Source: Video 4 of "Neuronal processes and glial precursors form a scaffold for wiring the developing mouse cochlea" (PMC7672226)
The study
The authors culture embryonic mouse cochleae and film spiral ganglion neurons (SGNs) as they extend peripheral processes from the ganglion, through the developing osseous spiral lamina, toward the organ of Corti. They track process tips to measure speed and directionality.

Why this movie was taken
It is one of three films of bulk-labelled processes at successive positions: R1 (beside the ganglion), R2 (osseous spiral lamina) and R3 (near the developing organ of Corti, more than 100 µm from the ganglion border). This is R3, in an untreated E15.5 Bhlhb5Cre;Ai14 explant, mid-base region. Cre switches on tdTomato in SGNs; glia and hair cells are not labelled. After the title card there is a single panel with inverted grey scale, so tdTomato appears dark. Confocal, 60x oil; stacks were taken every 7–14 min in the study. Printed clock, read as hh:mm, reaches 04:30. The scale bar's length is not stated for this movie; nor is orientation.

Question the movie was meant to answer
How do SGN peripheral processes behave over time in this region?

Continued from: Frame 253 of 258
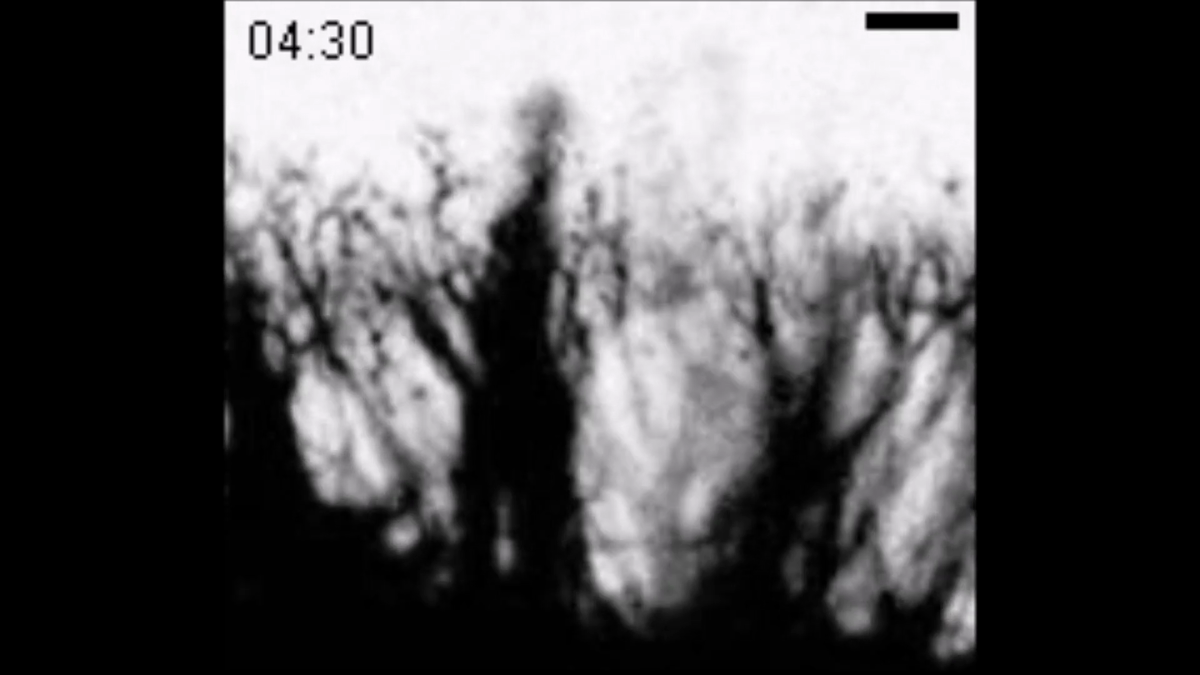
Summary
Spiral ganglion neurons extend peripheral processes by growth cones that grip their surroundings, pull on the shaft and either consolidate or withdraw. Here the processes arrived as thick fascicles that frayed into thin strands at the front (00:00). A pioneer ahead of the central fascicle left the view by about 00:40, and its shaft was gone by 00:50. A long, straight process shortened by about 0.8 of a scale bar from 01:10 to 01:40, regrew by 02:00, left the view by 02:40, and lost its distal shaft by 04:20. Another process arched sideways along the front from 01:00 to 01:30 and then collapsed into a loop. A second pioneer advanced quickly from 02:10 to 02:40. The tapered process along its base was gone by 03:20, and a thick leading shaft, probably several neurites, formed by 03:30. That shaft held its reach after 03:50 while its end paled and its base widened. Meanwhile, the front forked, looped, crossed and grew denser, while the fascicle trunks and tdTomato-poor islands kept their layout. Some disappearances could reflect movement out of the imaged depth.

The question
In R3, single processes behave as explorers: tips advance in bursts (nearly a scale bar in 20 minutes for each pioneer), pause, turn sideways, branch and retract. The front as a whole changes far more slowly. Between frames 127 and 253, 3.5 hours apart, the edge of dense growth hardly moves on the left flank and gains roughly half a scale bar at the central fascicle and island, while the zone behind it fills in. Outgrowth toward the target therefore continues, as frames 187 and 223 also show. In other E15.5–E16.5 explants, sparsely labelled processes entered the outer hair cell region and then retracted (PMC4566076); whether these tips had met hair cells is unknown. The movie answers the question partly. Dense labelling hides individual identities, depth shifts (probably at 01:30 and 02:10) can mimic retraction or filling-in, and the most visible tips bias my reading. Absolute speed, differences from R1 and R2, and hair-cell contact cannot be judged from this film.

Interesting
1. A thick leading shaft forms near the second pioneer's base within about 10 minutes (03:20–03:30), before advancing slowly. Followers may zipper onto an existing neurite. Confidence is low to moderate, because a depth change could contribute. Sparse multicolour labelling with full z-stacks, with and without adhesion-blocking antibodies, would test this.

2. Processes seem to lose only their ends and regrow from the shaft that remains, as when the long process shortened by 01:40 and extended again by 02:00, and when the slender process beside the leading bundle lost its tip at 04:10 and carried a new one at 04:20. A stable microtubule core in the surviving shaft could let exploration restart cheaply. Confidence is low to moderate, since bundled neighbours could be mistaken for one process. Single-neuron tracking with a microtubule label would help.

3. Small tdTomato-positive spots sit ahead of the front, and they may differ in kind. One stays put for two hours with a faint oblique strand pointing to it, so it is probably a stalled tip. Two others appear close to tips that have just been lost, at 03:20 and 04:10, and the first of these drifts toward the leading bundle before disappearing. These could be shed tips, hinting at early pruning, or ends of out-of-focus processes. Confidence is low. Membrane labelling in three dimensions would show whether they are connected, and labelled glia or macrophages whether fragments are cleared.

